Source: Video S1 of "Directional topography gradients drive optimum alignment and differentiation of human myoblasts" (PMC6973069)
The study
The authors grow human myoblasts (clone V49, from orbicularis oculi muscle biopsies) on uncoated silicone rubber (PDMS) carrying parallel, wave-shaped wrinkles whose wavelength and height change gradually along the surface, from about 1.5 µm wavelength and 0.18 µm height to about 9.9 µm and 2.2 µm. They test how this surface affects the cells as they grow, fuse into multinucleated myotubes and mature; flat PDMS and culture plastic are controls.

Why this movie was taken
To look at the living cells after four days in differentiation medium. Two separate videos are stacked one above the other, both at four days. Greyscale images from an inverted light microscope with a CCD camera; no fluorescent marker is described for this movie. The videos were edited together. The panels are unlabelled; the section of the gradient shown, scale, frame interval and playback speed are not stated.

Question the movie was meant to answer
How do the myotubes on the wrinkled surface look and behave when filmed live at this stage?

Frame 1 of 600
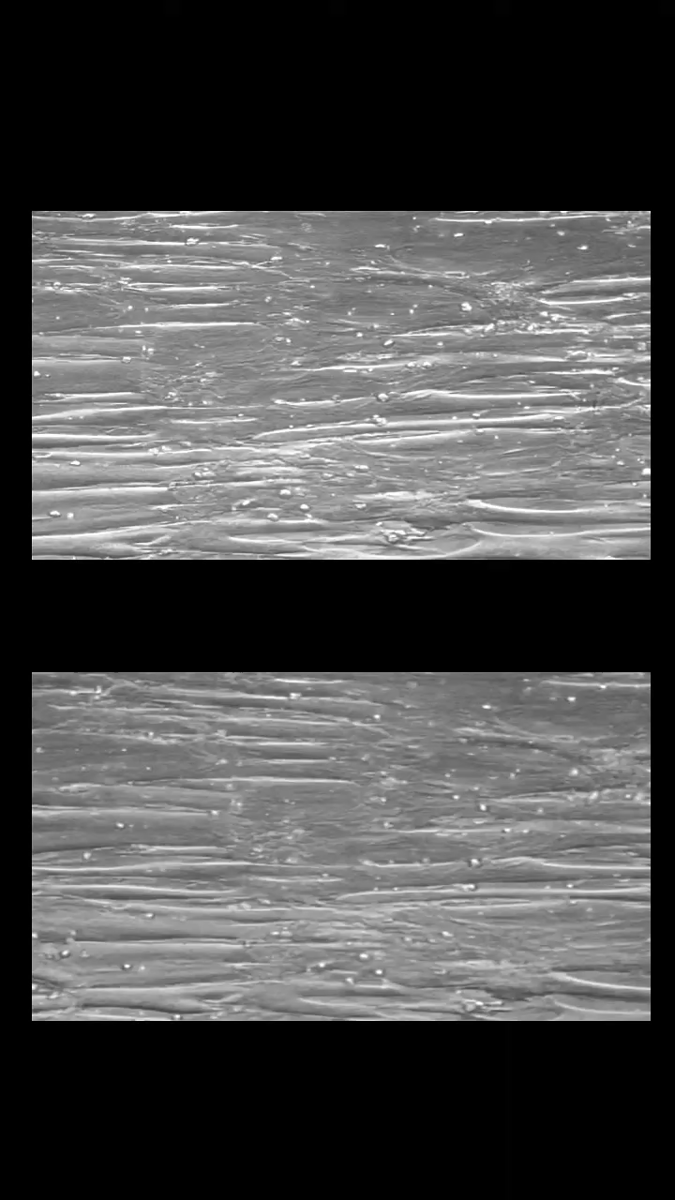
Human myoblasts that have left the cell cycle fuse into long, multinucleated myotubes, which then assemble actin and myosin into sarcomeres and build the membrane and calcium-release machinery that couples excitation to shortening. The wrinkled PDMS should act through contact guidance: adhesions and stress fibres form more readily along ridges than across them, so myoblasts line up, meet end to end and fuse into parallel tubes. Live filming at four days of differentiation can show what fixed staining cannot, namely whether these myotubes move, remodel, detach or twitch.

The culture is already well differentiated and strongly ordered. Long myotubes, with edges made bright by refraction at their raised sides, run nearly parallel across both fields, probably along the wrinkles, although the wrinkles cannot be told apart with confidence from cell edges here. Some tubes taper or end among patches of finer, less ordered material, probably unfused myoblasts or thin cell processes. The small, round, refractile bodies scattered on top are probably dead or loosely attached cells and debris, common during differentiation. The two panels share many landmarks, displaced sideways, so they appear to show overlapping parts of one culture rather than independent samples. A single frame cannot show whether any myotube is contracting.

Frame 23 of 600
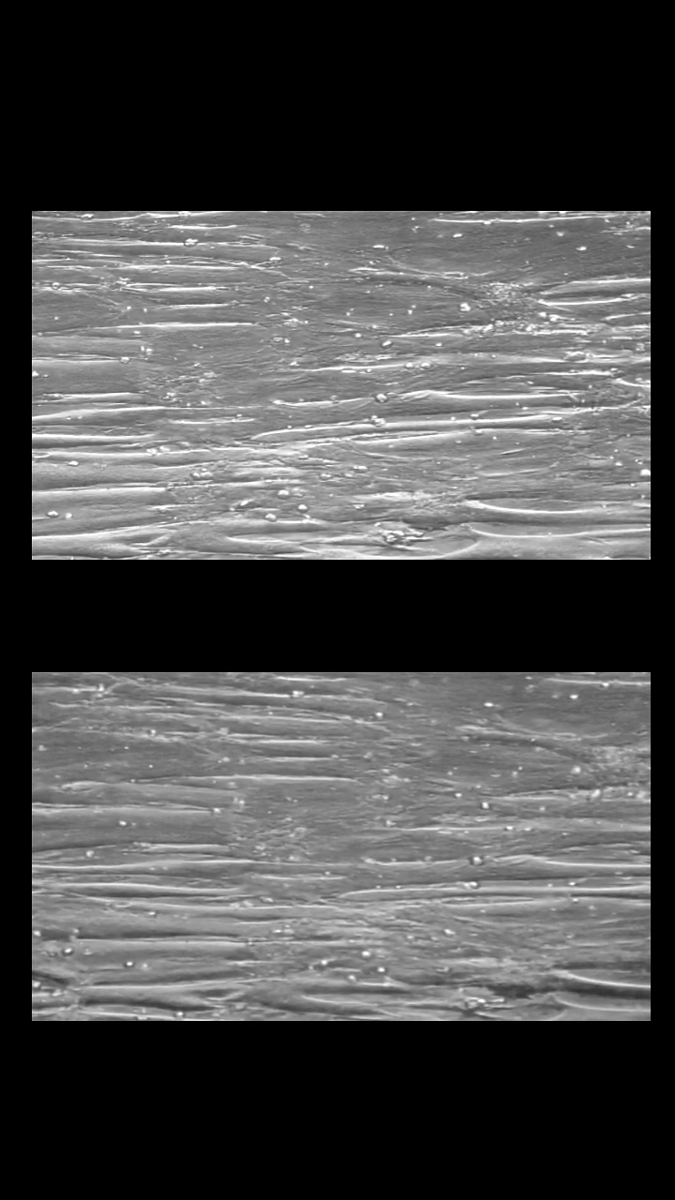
The myotubes are already contracting. In the upper panel they are still for the first few frames, then around frame 5 shorten together, hold most strongly near frames 8–10 and relax by about frame 16. The lower panel's tubes are partway into a contraction at the opening frame, relax by about frame 11 and start another at frame 22–23. The movements are small, a fraction of a rounded body's width, and run mostly along the fibres. Neighbouring tubes and the bodies they carry slide in opposite directions and then return, which drift of the whole field cannot do.

A quick pull and a slower release are what a muscle twitch should look like: calcium released from the sarcoplasmic reticulum lets myosin pull on actin, and relaxation follows as the calcium is pumped back. At least some of these tubes therefore probably have working sarcomeres at day four. The slow shared shift of each panel is drift. The shadow gathering along the lower panel's edge by frame 18 develops while its tubes are relaxed, so it is not part of the twitch.

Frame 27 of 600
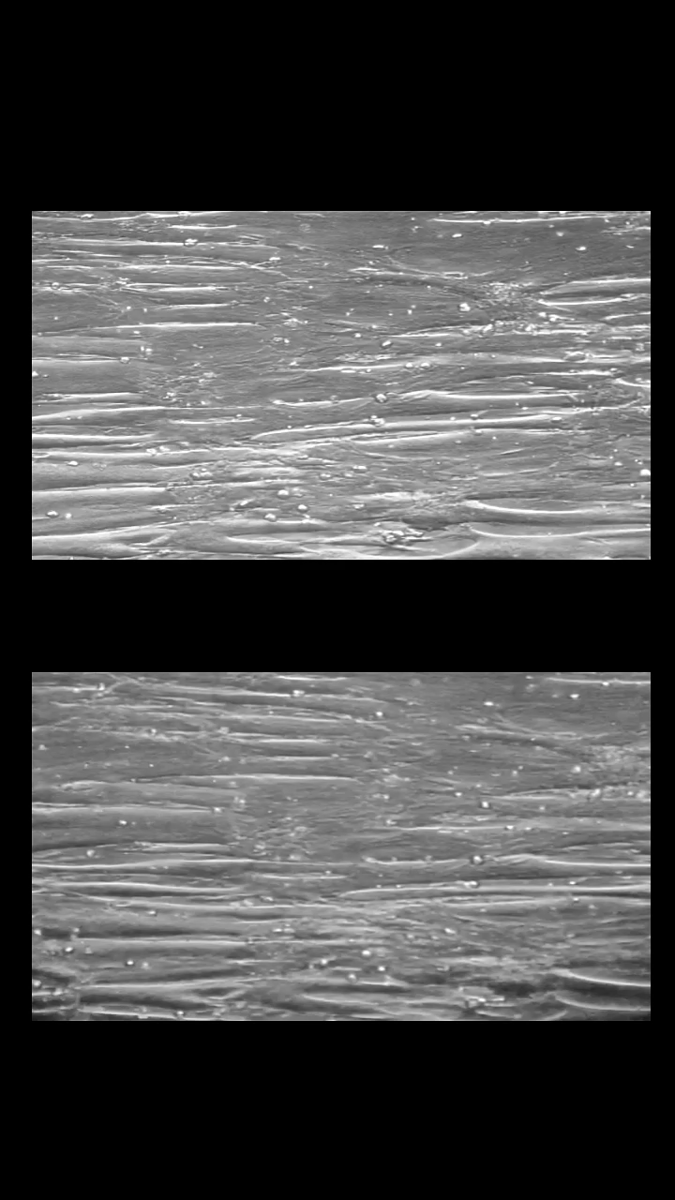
The lower panel's myotubes go through most of a contraction here. They are about half shortened at frame 23 and reach their peak at about frames 25–27. Rounded bodies and tube edges in different parts of the field are drawn along the fibre axis, some one way and some the other, within the same frame or so. The upper panel's tubes stay relaxed, so the two panels are not in step.

So rapid a rise, shared by tubes that do not visibly touch, suggests that one signal excites them nearly together. An outside stimulus or electrical coupling between tubes could do this, and nothing in these frames tells the two apart.

The shadow along the lower panel's edge also deepens, but it was building before this contraction began and did not accompany the first one. It is broad rather than tied to single tubes, so lighting or focus explains it better than bulging.

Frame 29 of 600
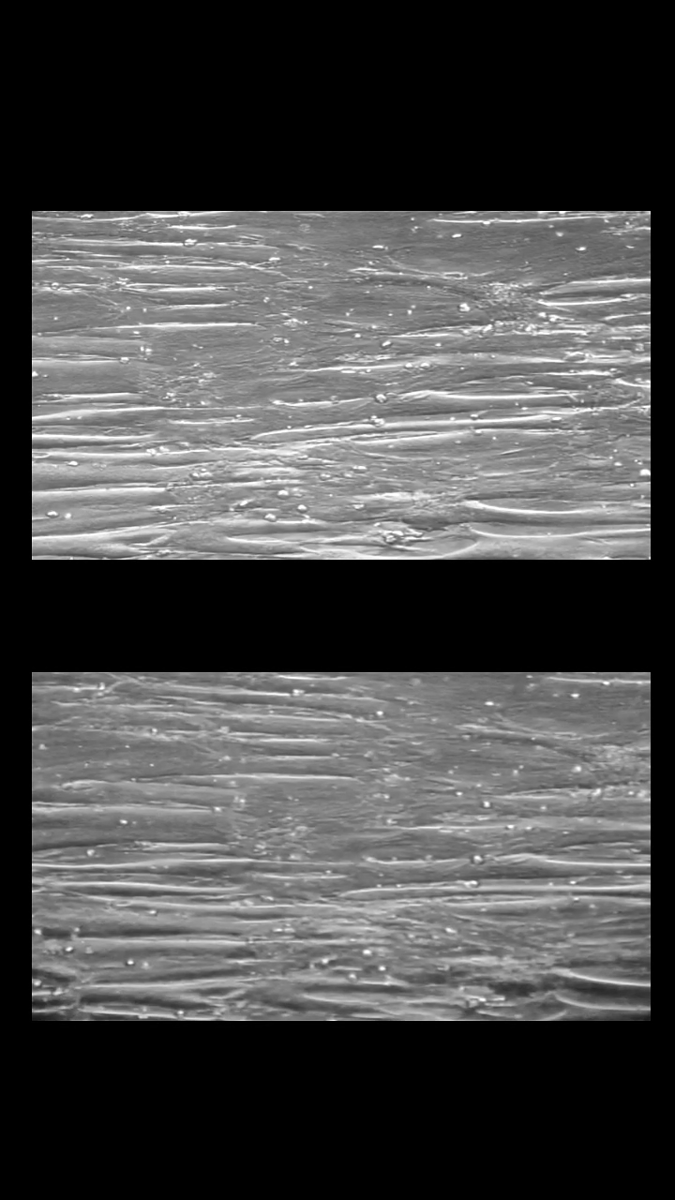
The lower panel's myotubes let go. From their peak at frame 27 they lose more than half of their displacement by frame 29, and the rounded bodies and tube edges slide back along the fibre axis toward their resting places. The upper panel's tubes remain at rest.

Relaxation in muscle is active work as well as elastic recoil: calcium pumps must clear the cytoplasm before cross-bridges detach, while the stretched neighbours, adhesions and substrate pull the tube back to length. The return to the starting position shows that the layer is elastic on this scale and that the tubes' anchors have held.

The broad shadow at the lower panel's edge stays deep while the tubes are already relaxing. That mismatch in timing is another reason to read it as lighting or focus, not as the tubes thickening when they shorten.

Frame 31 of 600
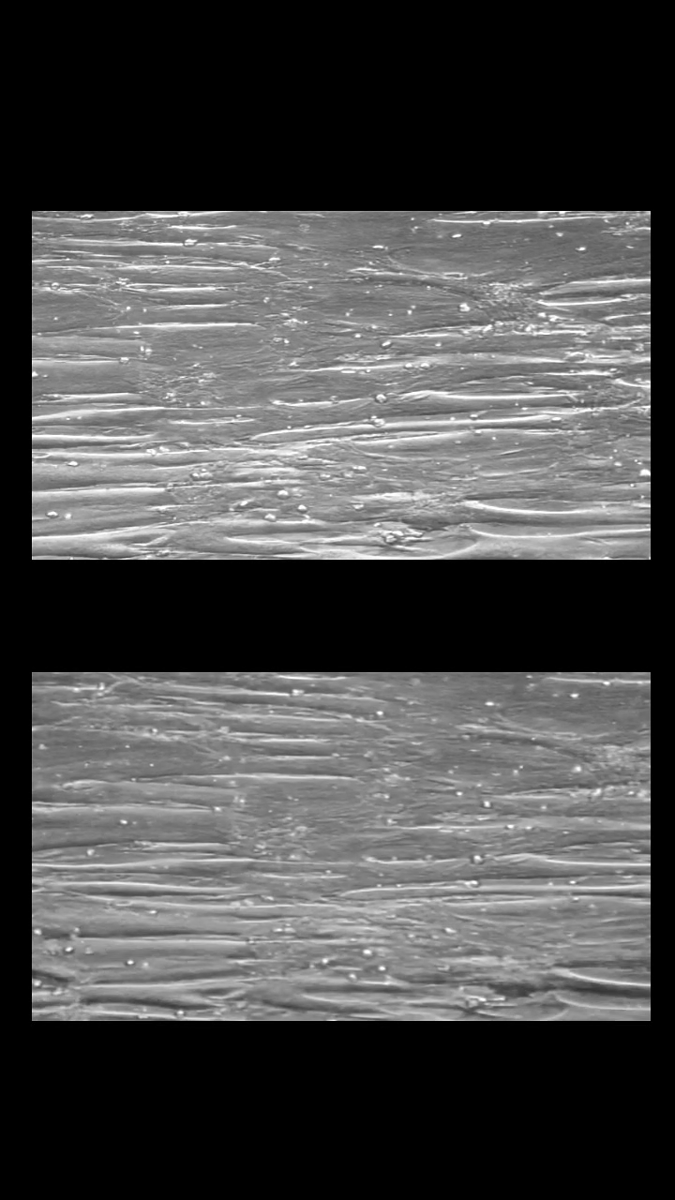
The lower panel's myotubes finish most of their relaxation, passing from roughly two-fifths of their peak displacement at frame 29 to about a quarter at frame 31. Release is slowing: the fast part came just before, and the last part tails off, as expected when calcium is cleared and elastic recoil runs down. Tube ends beside the patch of finer, unordered cells settle back without visible tearing or slipping. The upper panel's tubes are still at rest.

The shadow along the lower panel's edge lightens sharply over the same frames. It is tempting to read this as tubes flattening as they relax, but the first relaxation came with no such lightening, and the brightness changes as a broad band across many tubes and the spaces between them. A lighting or focus change that happens to overlap with this twitch is the simpler explanation.

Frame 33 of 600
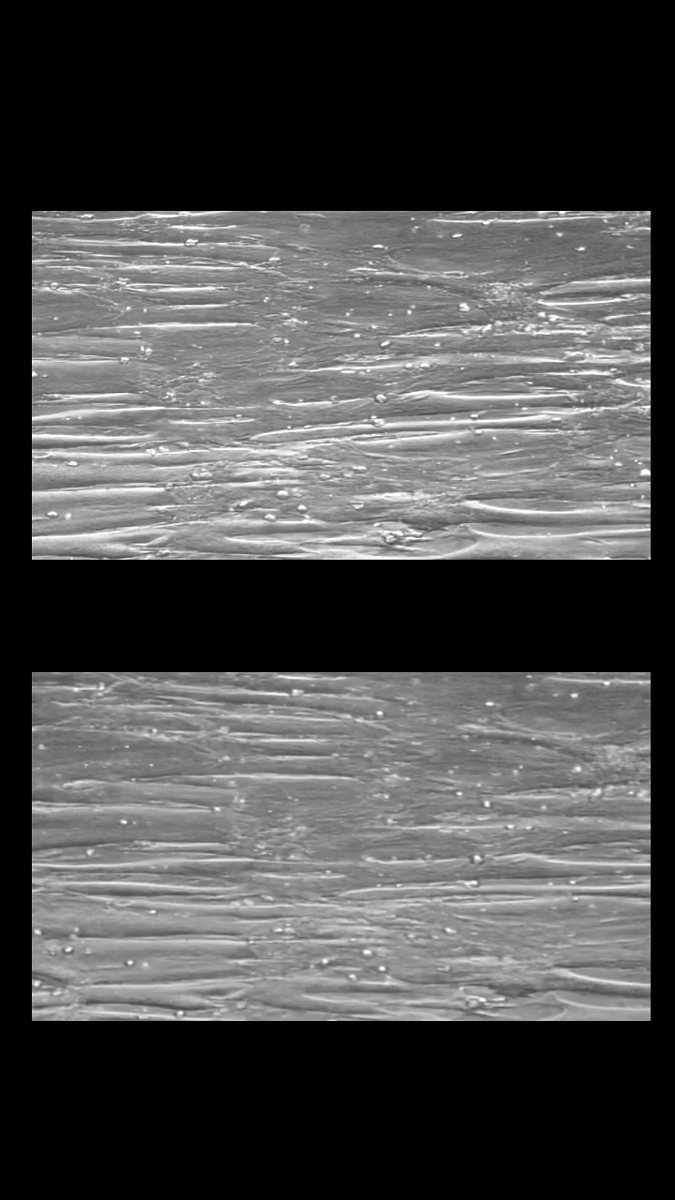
The two panels change places: the lower panel's myotubes reach their resting length by about frame 33, just as the upper panel's begin to shorten again. In the upper panel, bodies and tube edges start moving at frame 32 and are about halfway to their peak one frame later, again along the fibre axis and in opposite directions in different parts of the field. This is that panel's second contraction, some 28 frames after the first began.

The lower panel's cycle, from one contraction to the next, is shorter. If both panels show the same tubes, as the shared landmarks suggest, they must have been filmed separately, either at different beating rates or with different frame timing.

The lower panel's broad shadow finishes fading and leaves no change in the tubes, which fits a passing lighting or focus effect.

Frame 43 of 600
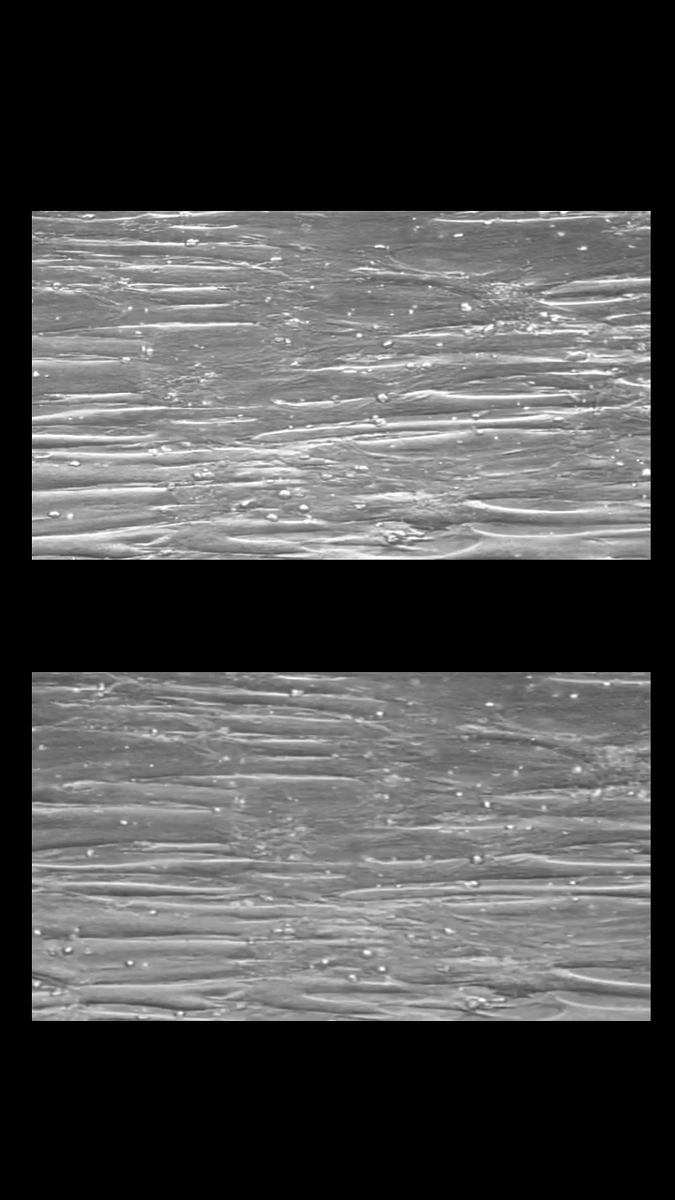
The upper panel's myotubes complete a whole twitch. They reach peak displacement around frames 35–38, are half relaxed near frame 39 and rest again by about frame 42. Some bodies are carried one way along the axis and others the opposite way, then all come back. That is contraction, laid over a small shared shift of the field that does not return with it.

The patch of finer, less ordered cells where several tubes end is pulled partly crosswise during the twitch. Those cells are probably passive, dragged by the tubes attached to them. If so, tubes that end in a patch are still mechanically joined to the layer.

The lower panel's tubes are relaxed throughout. They last pulled at frames 22–30 and are due again only after this stretch, if their spacing holds.

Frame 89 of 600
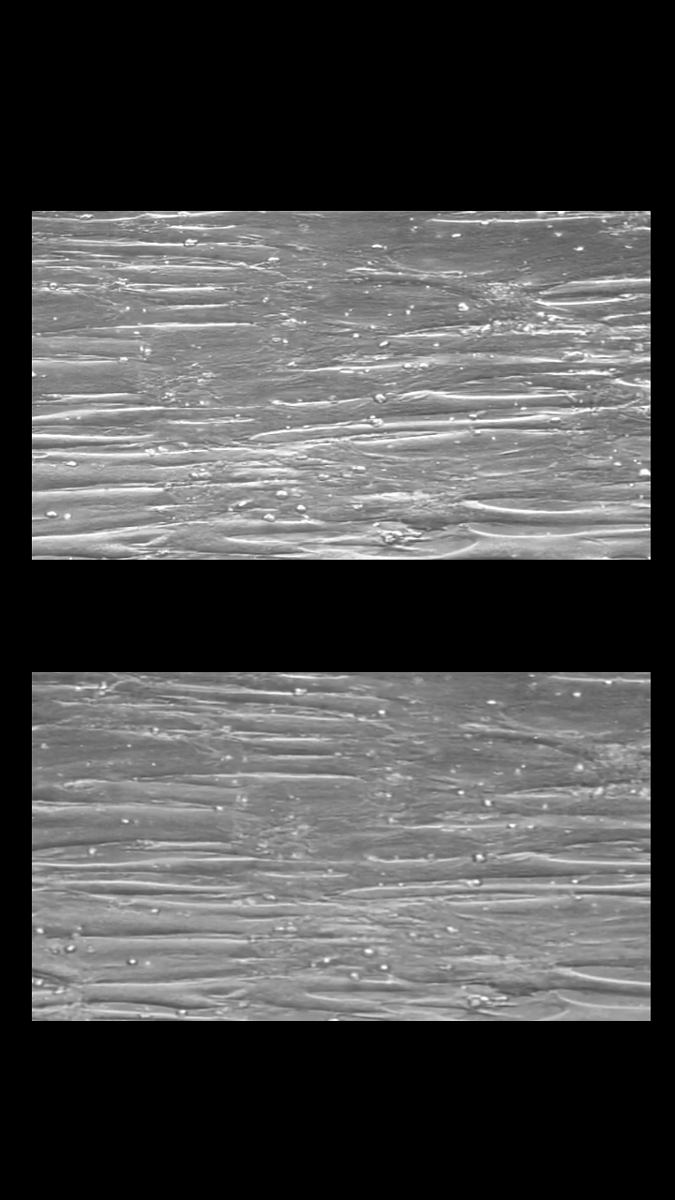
A steady rhythm is now clear. The upper panel's myotubes contract at about frame 60 and begin again near frame 87, keeping close to 27 frames between beats. The lower panel's contract at about frames 44 and 66 and start again near 88, about 22 frames apart. At frame 89 both panels happen to be contracted, but only because two different rhythms briefly coincide.

Each beat repeats the last: the same bodies and tube edges move the same way along the axis and return. Cultured human myotubes without nerves typically do not contract spontaneously (PMC7909653), so so regular a beat may mean that they are being stimulated, although the background mentions no stimulus. Spontaneous, electrically coupled activity is the alternative.

Beneath the beating, the panels also drift slowly in opposite directions along the axis, without return, which fits separate recordings.

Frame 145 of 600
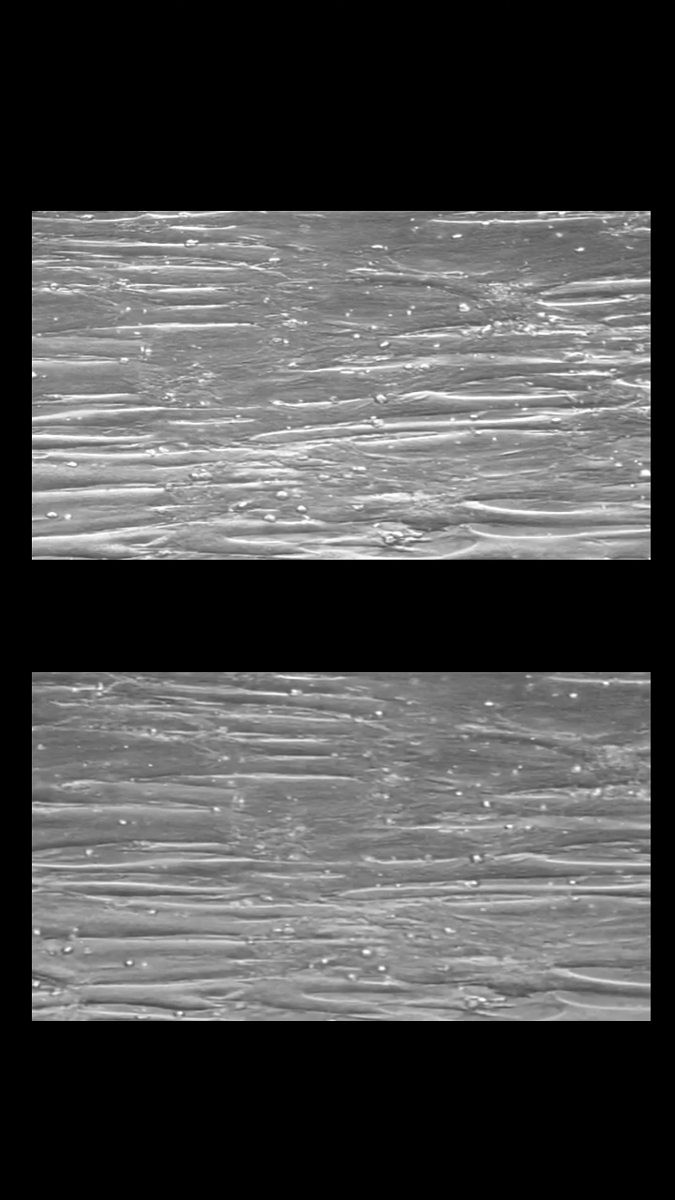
The myotubes keep beating on time. The upper panel's relax from the beat seen at frame 89, contract again near frame 115, and start another at 142, so that frame 145 catches them almost fully shortened. The lower panel's also relax, then contract near frames 110 and 131–132, and are at rest by 145.

Tubes across each field start within about a frame of one another, including tubes with patches of finer cells between them. Such synchrony implies a shared trigger. In rat myotube cultures of similar age, near-simultaneous electrical bursts across the dish were taken as a sign that myotubes are electrically connected (PMC5095645); a stimulus applied through the medium would do the same.

The lower panel as a whole darkens slightly. That change does not follow the beats, so it is lighting or focus.

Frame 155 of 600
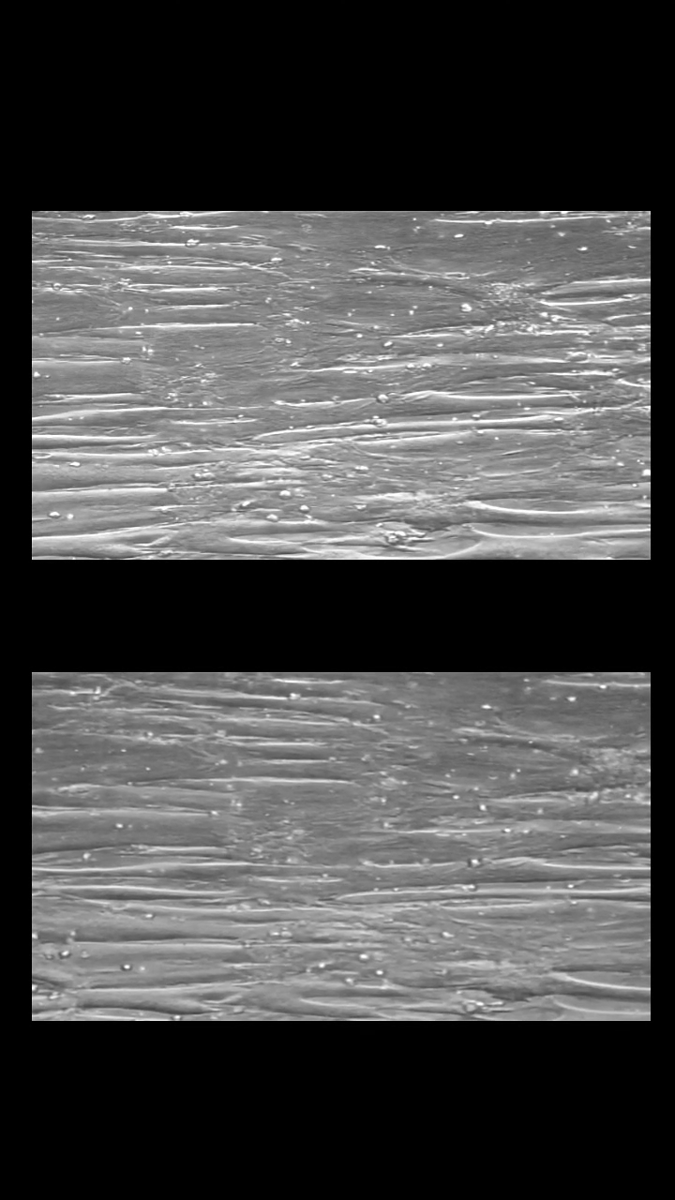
The upper panel's myotubes are relaxing. They are near peak shortening at frame 145 and almost back at rest by 155, and the unevenness across the field is real: tubes, bodies and patch cells that were pulled hard travel back furthest, while the curved tube ends beside the lower patch hardly move. Tubes evidently differ in how much they shorten, or in how much of it their anchors and neighbours allow.

The lower panel's tubes rest until about frame 153, then begin a new contraction and are well into it at 155. Over the same frames the whole lower field, tubes, bodies and finer cells alike, is carried mainly crosswise. Sarcomeres pull lengthwise, so that larger shared shift is stage or image drift, with the beat riding on top of it.

